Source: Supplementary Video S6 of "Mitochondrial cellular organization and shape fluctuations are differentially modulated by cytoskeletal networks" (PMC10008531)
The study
The authors use cultured, immortalized Xenopus laevis melanocytes, which are large, thin, adherent cells. They perturb microtubules, F-actin or vimentin filaments one at a time and examine the organization, shape and movement of mitochondria in living cells.

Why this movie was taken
It is the F-actin example in a set of representative movies, one per condition (control, nocodazole, latrunculin-B, vimentin mutant, vinblastine), used for tracking individual mitochondria. The cells were incubated with 10 µM latrunculin-B for 30 min to depolymerize F-actin. Green is EGFP-XTP, a tau-like protein that labels microtubules; red is MitoTracker Deep Red FM, which labels mitochondria. Actin itself is not labelled. Single two-colour panel, live confocal time-lapse, 0.90 frames/s (about 1.1 s apart), 150 frames, about 2.8 min. Pixel size 0.103 µm, field about 53 µm wide, scale bar 5 µm. No clock is printed.

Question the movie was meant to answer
How do individual mitochondria move and change shape over seconds to minutes, and how do they relate to microtubules, in a cell treated with latrunculin-B?

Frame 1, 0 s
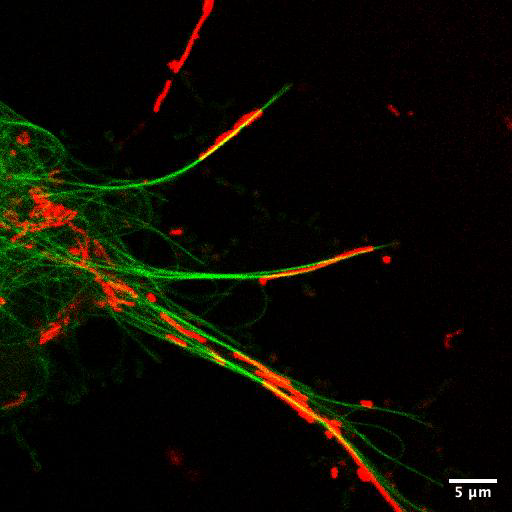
This frog melanocyte moves and anchors its mitochondria through the cytoskeleton. In animal cells generally, kinesins and dynein pull mitochondria in opposite directions along microtubules, while F-actin supports the cortex and, with myosins, helps tether and reshape them. Latrunculin-B sequesters actin monomers, so filaments disassemble. The movie asks how mitochondria move and bend when microtubules, with vimentin, are left to guide them.

After 30 min of drug, the XTP-labelled microtubules persist. They curve and cross in the cell body, then converge into tight bundles filling narrow arms, one of which splays into separate curved microtubules near its far end. Such arms may remain where the cortex lost tension and the cell margin drew in, but there is no pre-drug frame or actin label, and a vimentin-mutant cell filmed in the same study also has thin processes with bundled microtubules, so the shape alone does not report the drug.

Mitochondria follow this layout: in the arms they lie stretched for several micrometres along the bundles, some stacked side by side, whereas in the cell body they are clumped and irregular. A few are short or round. The long mitochondrion apart from the bundles, already interrupted by a gap toward its cell-facing end and with almost no XTP beside it, may belong to an unlabelled neighbour or to an arm with few labelled microtubules. Close alignment suggests attachment or confinement; only later frames can show transport.

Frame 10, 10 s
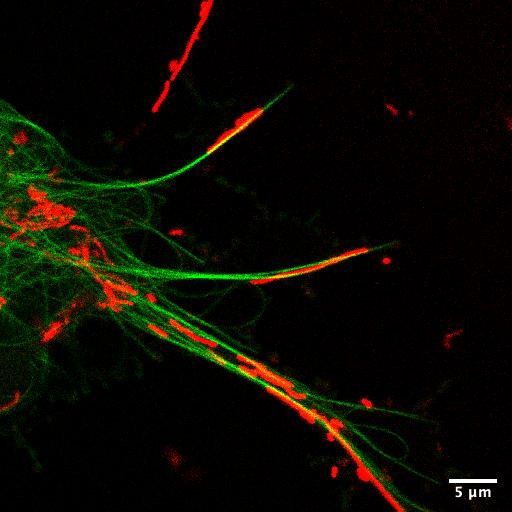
Motors are now probably moving neighbouring mitochondria independently along the microtubules. In the thick arm, a short mitochondrion stays nearly still until about 7 s, then runs about 2 µm toward the cell body in 3 s. Over the same seconds the longer one beside it moves about 1 µm outward, while the end of a stacked mitochondrion advances inward. Opposite movements among steady bundles argue against drift or sliding of the whole arm. If plus ends point outward, as in many animal cells, dynein would drive the inward run and kinesin the outward one.

In the middle arm, the long mitochondrion shifts inward by more than 1 µm until about 4 s, then slips partly back, suggesting opposing motors or elastic recoil. In the upper arm, the mitochondrion's inner end draws outward while its far end holds, so it shortens and thickens there, probably because that end is anchored. The gap in the outlying mitochondrion nearly closes, but contact does not establish fusion.

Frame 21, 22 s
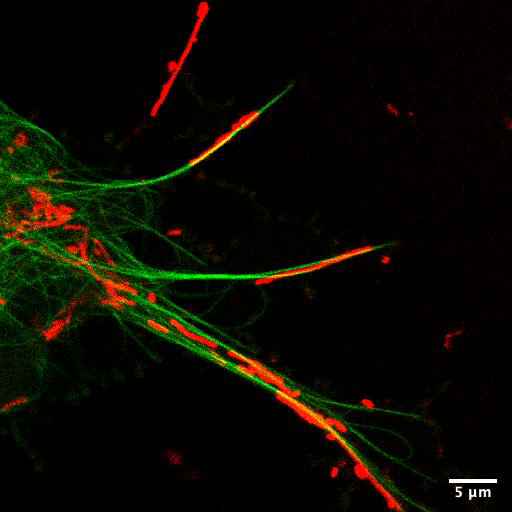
Individual mitochondria are still being pulled independently along steady microtubule bundles, and one is now stretching. In the upper arm, the mitochondrion's inner end barely moves until about 14 s, then creeps roughly 2 µm toward the cell body while its outer end follows by only about 0.5 µm. It lengthens and its thick part thins, reversing the earlier shortening. Motors probably pull on the leading end while attachments or drag hold back the rest; the outer end's movement shows that it is not rigidly anchored, as I suggested before.

In the thick arm, the short mitochondrion that was running inward continues for more than 1 µm until about 12 s, then reverses and slips back about as far before pausing, so one organelle can switch direction within seconds. The stacked mitochondrion's inner end advances about 1 µm inward, while the inner end of the mitochondrion next to it draws outward by a similar amount. The middle arm's mitochondrion slips slightly farther outward.

The outlying mitochondrion's gap, near its cell-facing end, is no longer resolved from about 13 s. Its swollen far end also draws inward, so its two parts were probably pushed together; fusion would require evidence of shared membrane or contents.

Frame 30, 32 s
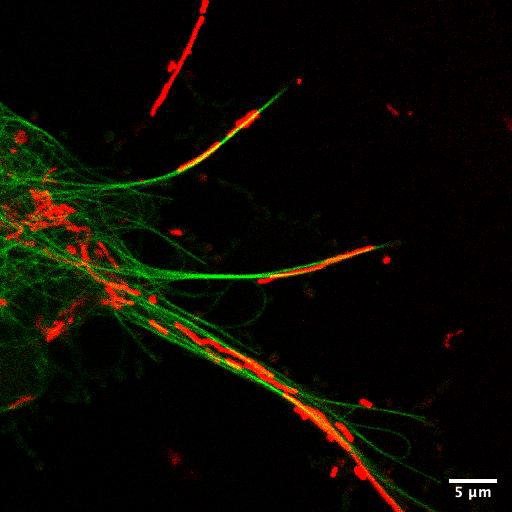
Opposing forces along the steady microtubule bundles now appear to be drawing mitochondria apart as well as stretching them. In the upper arm, the mitochondrion's inner end creeps steadily another 1.3 µm or so toward the cell body while its outer end holds. Its middle thins until, by 30–32 s, only XTP-labelled microtubules are clear between the two parts. Motors may be pulling out a thin tubule or completing fission, but two overlapping mitochondria sliding apart would look similar.

In the thick arm, the stacked mitochondrion reaches inward until it touches its neighbour, and another beside it also moves inward. The stack's outer end barely moves, which suggests stretching or sliding within the stack. Farther out, the next mitochondrion's inner end withdraws outward by about 2 µm, and the short one near the splay shifts outward too.

The outlying mitochondrion stays continuous where its gap closed, through its inner half, but at about 31 s a narrow break appears at a new place, roughly 7 µm away near its far end. The inner junction has therefore held, which allows fusion there, while the far piece may be splitting off by fission or may be a second mitochondrion that had overlapped it. The middle arm's mitochondrion hardly moves.

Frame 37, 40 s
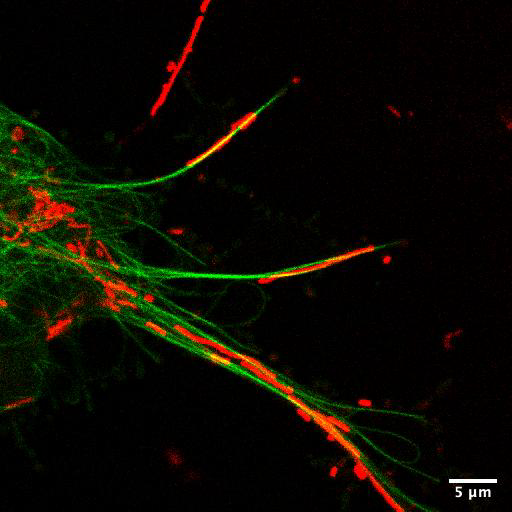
The stretched mitochondrion in the upper arm is now recoiling. From about 34 s its inner end slips outward by just over 1 µm while its outer end eases slightly inward, and its thinned middle shows MitoTracker throughout again by about 38 s. This weakens my suggestion of completed fission: a thin, unresolved tubule probably still joined the parts, and its tension shortened them once motors released or reversed. Two overlapping mitochondria sliding back together, or refusing, remain possible.

In the thick arm, a mitochondrion beside the stack moves nearly 2 µm toward the cell body, mostly after 37 s, and the one at the splay also shifts inward. Neighbours in the stack barely move, so transport remains individual. The bundles hold their course, but a looped microtubule in the splay bulges about 1 µm farther outward, probably by sliding, growth or bending with little cortical restraint; the film cannot separate these.

The middle arm's mitochondrion, the outlying one and the cell-body clump stay nearly still, so neither drug nor microtubule contact alone makes mitochondria move continuously.

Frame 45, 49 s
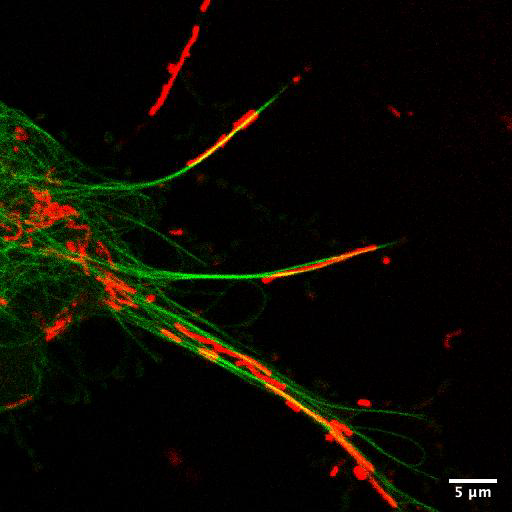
The tightly packed mitochondria in the thick arm are still being driven separately, and one now seems to be pulled from both ends. From about 43 s, the inner end of the long mitochondrion beyond the stack advances steadily, by just over 2 µm, toward the cell body. Its outer part extends about 2 µm the other way, and its middle thins against the XTP-labelled bundle. Oppositely directed motors at the two ends could stretch it this way, but overlapping mitochondria sliding apart would look similar.

Nearby, the short mitochondrion beside the stack continues inward by about 2 µm until 44 s, then slips back a little and pauses. The one that ran inward early in the movie now moves outward about 1.5 µm, mostly after 46 s, so it probably has access to motors of both directions or to microtubules of mixed polarity.

The outlying mitochondrion's new gap near its far end widens to about 1.5 µm as its main part draws back by about 1 µm, whereas the junction nearer the cell stays unbroken. The far piece is thus behaving as a separate organelle; whether fission or sliding of overlapping mitochondria freed it is not resolved. The upper arm's mitochondrion holds its recoiled length.

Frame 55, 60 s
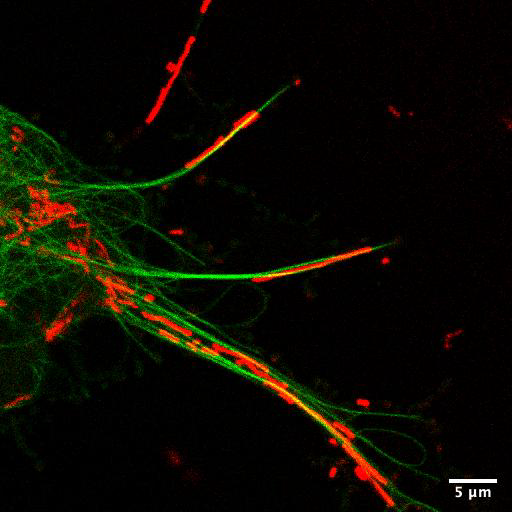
One mitochondrion is now leaving the thick arm's stack, probably pulled by motors along the steady microtubules. Its inner end creeps inward at first, then moves faster after about 54 s, gaining 3–4 µm toward the cell body. By 57 s a clear gap separates it from the stack, and its outer end follows it inward. This is the neighbour that the stack had reached at about 32 s, and it comes away with much the length, about 5 µm, that it had before contact. Whole-organelle transport and a restored length favour temporary contact or overlap over fusion, although fusion followed by fission at the same place cannot be excluded. A short mitochondrion beside it hardly moves, so the arm itself is not sliding.

Farther out, the long mitochondrion's outer end extends roughly another 2 µm outward. The middle arm's mitochondrion pauses until about 57 s, then its inner end moves inward by about 1 µm and its outer end by less, consistent with a pull on the leading end. The outlying mitochondrion's main part shifts about 1 µm inward as a unit, widening the gap to its far piece. Its whole inner length travels together, as expected if the junction that closed early has become a lasting connection.

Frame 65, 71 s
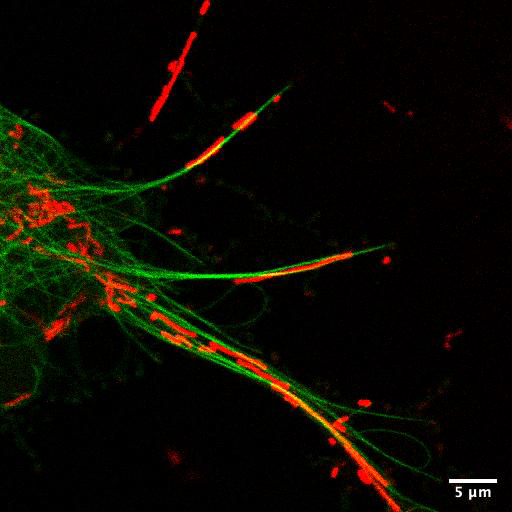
Motors are now probably hauling one whole mitochondrion in the middle arm along its steady microtubule bundle. Both of its ends move about 2 µm toward the cell body by 66 s, with little change in length, then it stalls and slips back slightly. The earlier uneven pull has become whole-organelle transport, interrupted as motors detach or meet opposition.

In the upper arm, the recoiled mitochondrion thins again, and from about 65 s a gap of just over 1 µm exposes the bundle. The outer ends barely move, so material probably flowed or drew back toward both ends. An unresolved tubule may persist, as I suggested at 40 s, so fission remains unproven. A small mitochondrion at this arm's tip stays still until 69 s, then jumps about 2.5 µm inward in roughly 2 s, close to the average of 1.2 µm/s measured for single dynein–dynactin complexes in human cells (PMC13016606).

In the thick arm, a mitochondrion near the splay abruptly bends away from the bundle, perhaps pulled by a second microtubule. The one nearest the cell body slips outward by just under 1 µm.

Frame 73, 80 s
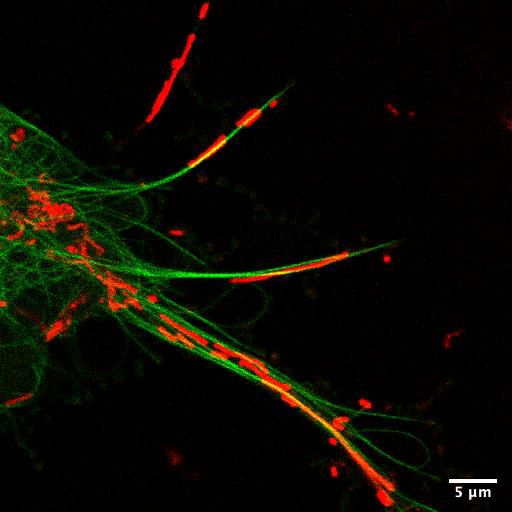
Transport in the thick arm has now turned outward, probably driven mostly by kinesin if microtubule plus ends point that way. Near the splay, a thick, rounded mitochondrion moves 3–4 µm away from the cell body between 71 and 77 s, then nearly stops. The thin MitoTracker-labelled stretch ahead of it disappears as it advances, so the rounded part may have caught up with its own tail as the organelle shortened, or passed a separate mitochondrion that withdrew. At the other end of the arm, the mitochondrion nearest the cell body continues its outward slip: its outer end gains about 1.5 µm and its inner end about 1 µm, bringing it closer to the stack.

In the upper arm, the small mitochondrion that left the tip keeps running inward until it meets the outer part at about 72 s, having covered 4–5 µm in some 3 s. It then parts from it and drifts about 1 µm outward, settling just beyond its end. Such a fast approach without lasting attachment shows that touching is not enough to join mitochondria here.

The upper arm's main gap persists as both parts shift slightly outward, and the middle arm's mitochondrion eases only about 0.5 µm inward. A sustained gap makes fission more plausible, but an unresolved tubule could still bridge it.

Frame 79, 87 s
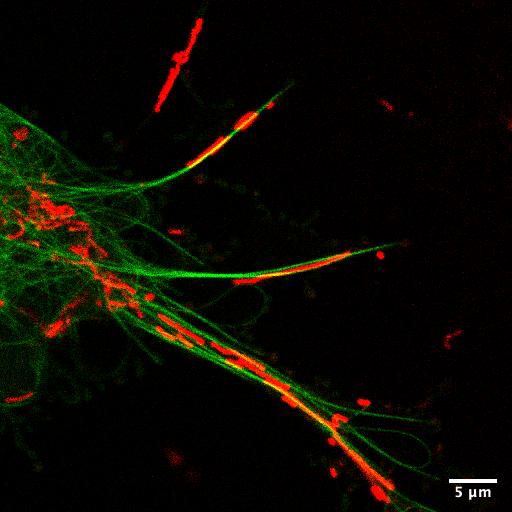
Opposing pulls have now brought the outlying mitochondrion's separated far piece back into contact with its main part. The far piece slides roughly 1.5–2 µm toward the main part, which edges slightly inward until about 82 s and then reverses; its inner end draws outward by nearly 2 µm. By 86–87 s the gap is no longer resolved. Because the inner end moves farther than the swelling along its length, the main part probably shortens as well as travels. Fusion is possible, but these two parts have already come apart once, at about 31 s, and contact alone does not show it.

In the thick arm, a short mitochondrion beside the stack appears to slip about 1.5 µm outward, while its neighbours barely shift inward. The rounded one beyond the splay slips back inward by just under 1 µm, so its outward run was not sustained, perhaps through elastic recoil or opposing motors.

The upper arm's gap narrows slightly as its facing ends approach, which suits a residual tubule but does not prove one. The microtubule bundles hold steady.

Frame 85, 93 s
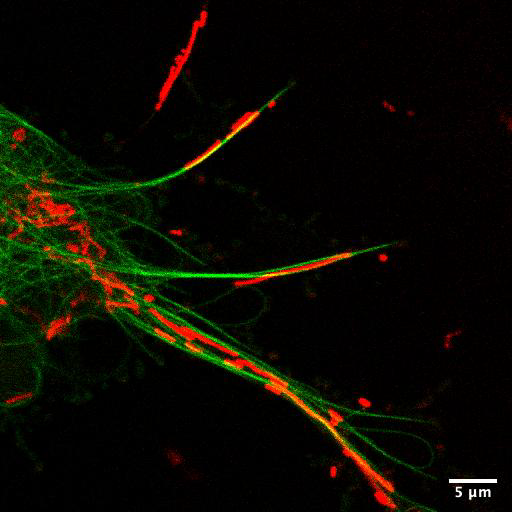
Motors are now probably hauling a mitochondrion of the thick arm's stack toward the cell body along the steady microtubules. It hardly moves until about 89 s, then its outer end travels inward by about 3 µm as its inner end closes on the mitochondrion ahead and appears to overlap it. That neighbour's leading end creeps inward by only about 1 µm, so the follower catches up. The resulting continuous MitoTracker profile could be overlap, contact or fusion. On the stack's flank, another mitochondrion moves inward by nearly 2 µm, while a short one nearer the cell body slips about 1 µm outward. Traffic therefore remains individual and two-way.

In the upper arm, the two parts briefly rejoin. The outer part sends a thin extension inward, and at 91–92 s MitoTracker runs unbroken between them; by 93 s a gap of about 0.6 µm has opened again. A residual tubule filling and emptying, brief fusion followed by fission, or two organelles passing through overlap could all do this, so earlier loss of signal between the parts did not prove fission.

The outlying mitochondrion's far end draws outward by about 1 µm, yet no gap reopens and its swelling flattens. This stretching suggests that the rejoined parts now hold together, through fusion, adhesion or overlap. The middle arm's mitochondrion holds its place.

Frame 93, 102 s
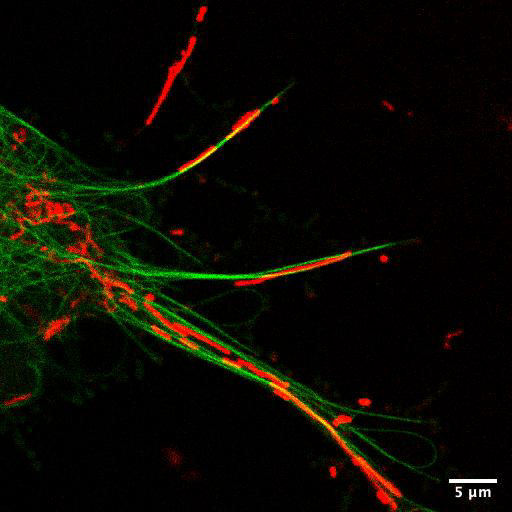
Motors have now probably parted the outlying mitochondrion's far piece again. A gap opens by 97 s, then widens to about 1.5 µm as the main part's inner end travels nearly 2 µm inward, mostly by 99 s. The piece leaves at about the length, near 2 µm, that it had before contact, so temporary contact fits best, although fusion followed by rapid fission cannot be excluded.

In the upper arm, the inner part runs about 1.5 µm toward the cell body by 97 s, then slips back about 1 µm, with both of its ends moving together. The bulk of the outer part stays nearly still, but its thin inner extension reaches about 1 µm inward until 100 s, almost touching the retreating part, then withdraws about as far. The inner part therefore moves as a separate mitochondrion would, while the extension could be pulled by its own motors or by a fine thread; completed fission is likely but not shown.

In the thick arm, a short flanking mitochondrion moves outward about 1.5 µm until 97 s, then returns about 2 µm inward. The leading mitochondrion edges inward by just under 1 µm, while the outermost long one shifts about 1 µm outward. The mitochondrion at the splay reorients away from the bundle, perhaps pulled by a diverging microtubule.

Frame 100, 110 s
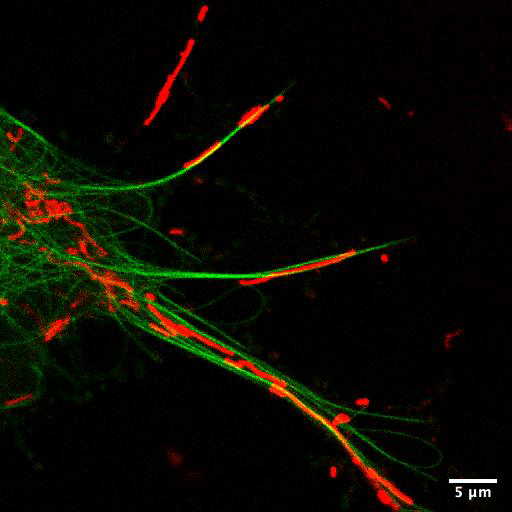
Contents or a second, overlapping mitochondrion now appear to be sliding along the outlying mitochondrion, while its outline stays almost in place. Its swelling travels about 2.5 µm inward, yet both ends move less than 0.5 µm and the gap to its far part persists. Matrix and membrane flowing within a tethered tubule would do this.

In the upper arm, motors probably now pull both parts outward, but unequally. The outer part's inner end gains about 1.7 µm, mostly after 104 s, and its outer end puts out a thin extension of about 1 µm toward the small mitochondrion beyond it. The inner part follows by only about 0.7 µm, and the gap widens to about 2.5 µm, which further favours separate organelles.

In the thick arm, the outermost long mitochondrion moves about 1.5 µm outward as a whole, both ends together. A short flanking mitochondrion runs 2–3 µm inward and slides over its neighbours, so their signals merge; its steady advance suggests overlap on parallel tracks rather than fusion. In the cell body, a thin MitoTracker-labelled tubule now links the clump to nearby mitochondria; growth, contact or movement into focus could explain it.

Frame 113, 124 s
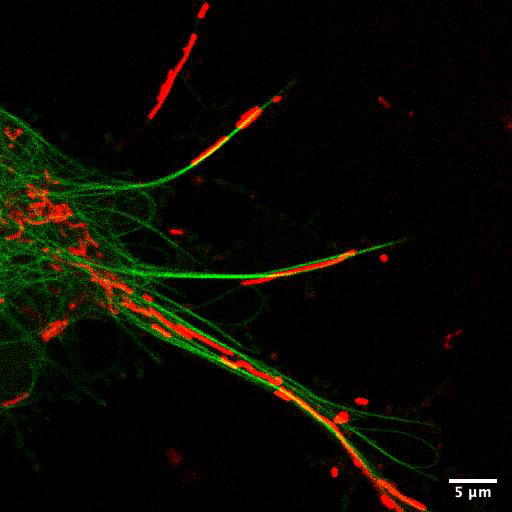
Motors are now probably driving one short mitochondrion of the thick arm past its neighbours toward the cell body. The flanking mitochondrion that began sliding over them gains roughly another 3 µm inward by 122 s, emerges beyond the leading mitochondrion's end, and by 124 s can no longer be separated from a thinner one ahead. The leading mitochondrion shifts little, and the other short one beside it is distinct again, so the earlier merging was probably overlap. Far out, the long mitochondrion moves another 1–1.5 µm outward as a whole.

In the upper arm, motors, or tension in a surviving thread, bring the two mitochondrial parts closer. The inner part creeps outward by about 0.8 µm, the outer part withdraws its thin outer extension and its inner end shifts inward by only about 0.3 µm, so the gap falls from about 2.5 to just over 1 µm. Neither part visibly elongates toward the other. Separate organelles carried by independent motors would do this, but a tether could too, so fission remains unproven.

The outlying mitochondrion's main part shifts about 0.6 µm outward, swelling included, so internal flow has given way to whole-organelle movement. The cell body's thin tubule bends but persists, making a brief shift into focus less likely.

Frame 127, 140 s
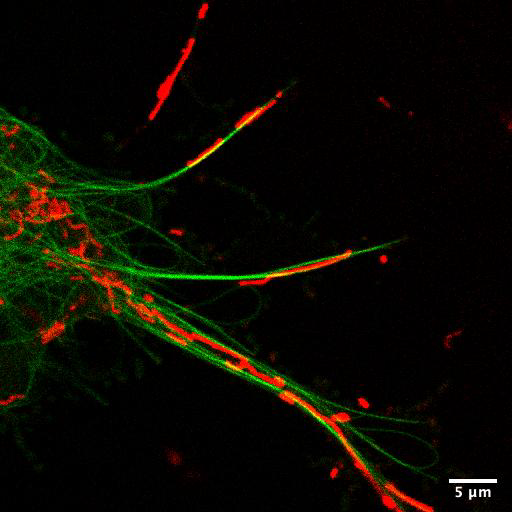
Motors in the thick arm now probably pull mostly outward, reversing the stack's inward advance. The follower that had overlapped the leading mitochondrion slides back outward by up to 2 µm; their overlap shrinks until, at about 133 s, a small gap shows between them, and the follower's outer end overlaps the next mitochondrion. The gap soon closes again, but two organelles that slide apart so readily were probably overlapping rather than fused. The short flanking mitochondrion slips outward by about 1.5 µm in small steps. The outermost long mitochondrion shifts outward by about 1 µm at both ends, separating its inner end from the thinner one alongside. Unequal displacements along steady microtubule bundles still favour individual transport.

In the upper arm, the outer part holds its inner end while its outer end stretches about 1.5 µm toward the tip, mostly after 134 s, and thins until it almost reaches the small mitochondrion there. The inner part backs about 0.6 µm toward the cell body, so the gap reopens to nearly 2 µm. This opposite movement ends the approach seen at 124 s and weakens the case for a tense thread.

The outlying mitochondrion shortens slightly and its swelling becomes more compact, as redistribution of its contents would produce. The middle arm's mitochondrion creeps only about 0.5 µm inward.

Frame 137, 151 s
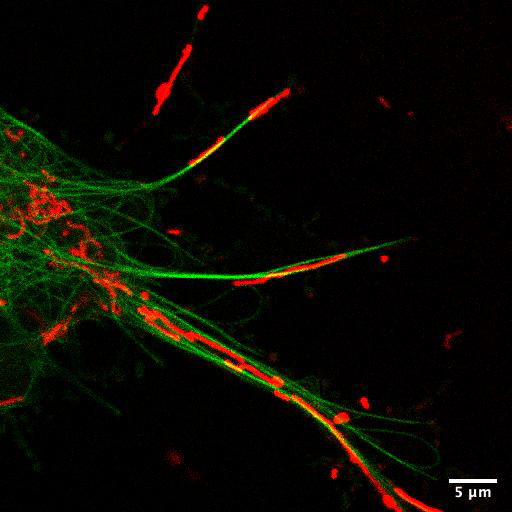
Motors are now probably hauling the upper arm's outer mitochondrion outward as a whole. Its extended outer end meets the small mitochondrion near the tip at about 141 s, and from then the two form one continuous MitoTracker profile, by contact, overlap or fusion. The trailing inner end follows by about 1.5 µm, mostly by 146 s, while the far end of the joined profile gains just under 1 µm, so the main body shortens and thickens. The inner part stays put, and the gap widens to about 3 µm without visibly drawing the facing end out. This further favours separate organelles, though a very thin, slack thread could escape detection.

The outlying mitochondrion contracts by more than 1 µm, with both ends drawing in around a rounder, nearly stationary swelling. Lost pulling force would let membrane tension gather its contents this way.

In the thick arm, traffic remains two-way: the outermost long mitochondrion's inner end shifts about 1 µm outward, while a short one just beyond the stack slips about 0.6 µm inward and separates from its neighbour. The middle arm's mitochondrion creeps about 0.6 µm inward along its steady bundle.

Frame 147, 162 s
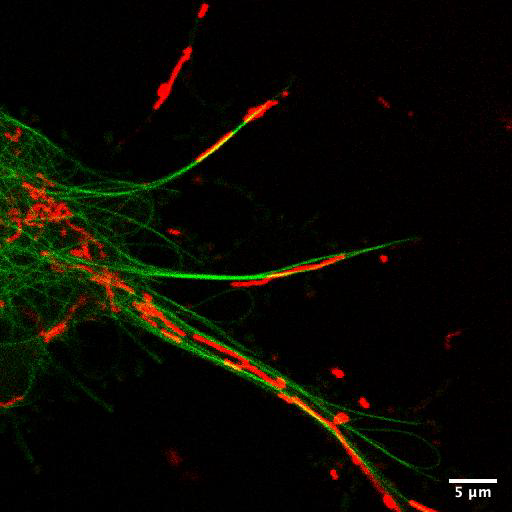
The upper arm's outer mitochondrion is now parting from the small mitochondrion at its tip. From about 159 s a gap opens between them and reaches nearly 1 µm by 162 s, as the main part draws its outer end back and thickens toward the cell body under motor pull, membrane tension or both. Since the small one was already a separate body there until about 141 s, temporary contact or overlap explains the parting well, although brief fusion and fission would look the same. The inner part moves about 1 µm outward, mostly after 158 s, so the gap falls to about 1.5 µm.

In the thick arm, a gap opens behind the stack's leading mitochondria at about 160 s as they edge inward, favouring contact or overlap over fusion. The outermost long mitochondrion's inner end retreats nearly 2 µm outward, mostly after 157 s.

The outlying mitochondrion's inner end draws in by over 1 µm by 157 s, then partly re-extends, suggesting elasticity or a renewed pull. The middle arm's mitochondrion and the main bundles barely change.

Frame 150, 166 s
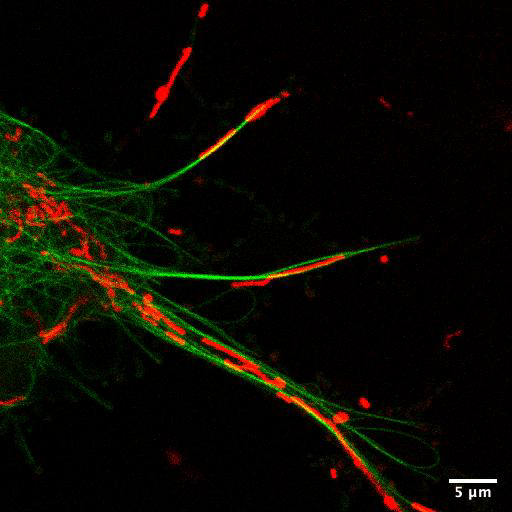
Motors or membrane tension now draw the inner end of the thick arm's follower mitochondrion steadily outward, by about 1 µm, while its outer part holds. The outer end of the mitochondrion ahead stays put, so the gap between them widens by shortening or sliding of the follower within its stack. Such easy separation further favours earlier contact or overlap over fusion.

In the upper arm, the main part's outer end reaches out again and the gap to the small tip mitochondrion almost closes by 166 s. A thin, poorly resolved connection could draw them together, but repeated contact between two organelles fits equally well. The inner part shifts only about 0.4 µm outward.

The outlying mitochondrion re-extends its inner end by about 1 µm while its far end holds, so a renewed pull is likelier than passive recoil alone. The middle arm's mitochondrion and the microtubule bundles barely move: with F-actin presumably depleted, mitochondria still move individually, intermittently and both ways along a stable microtubule layout.

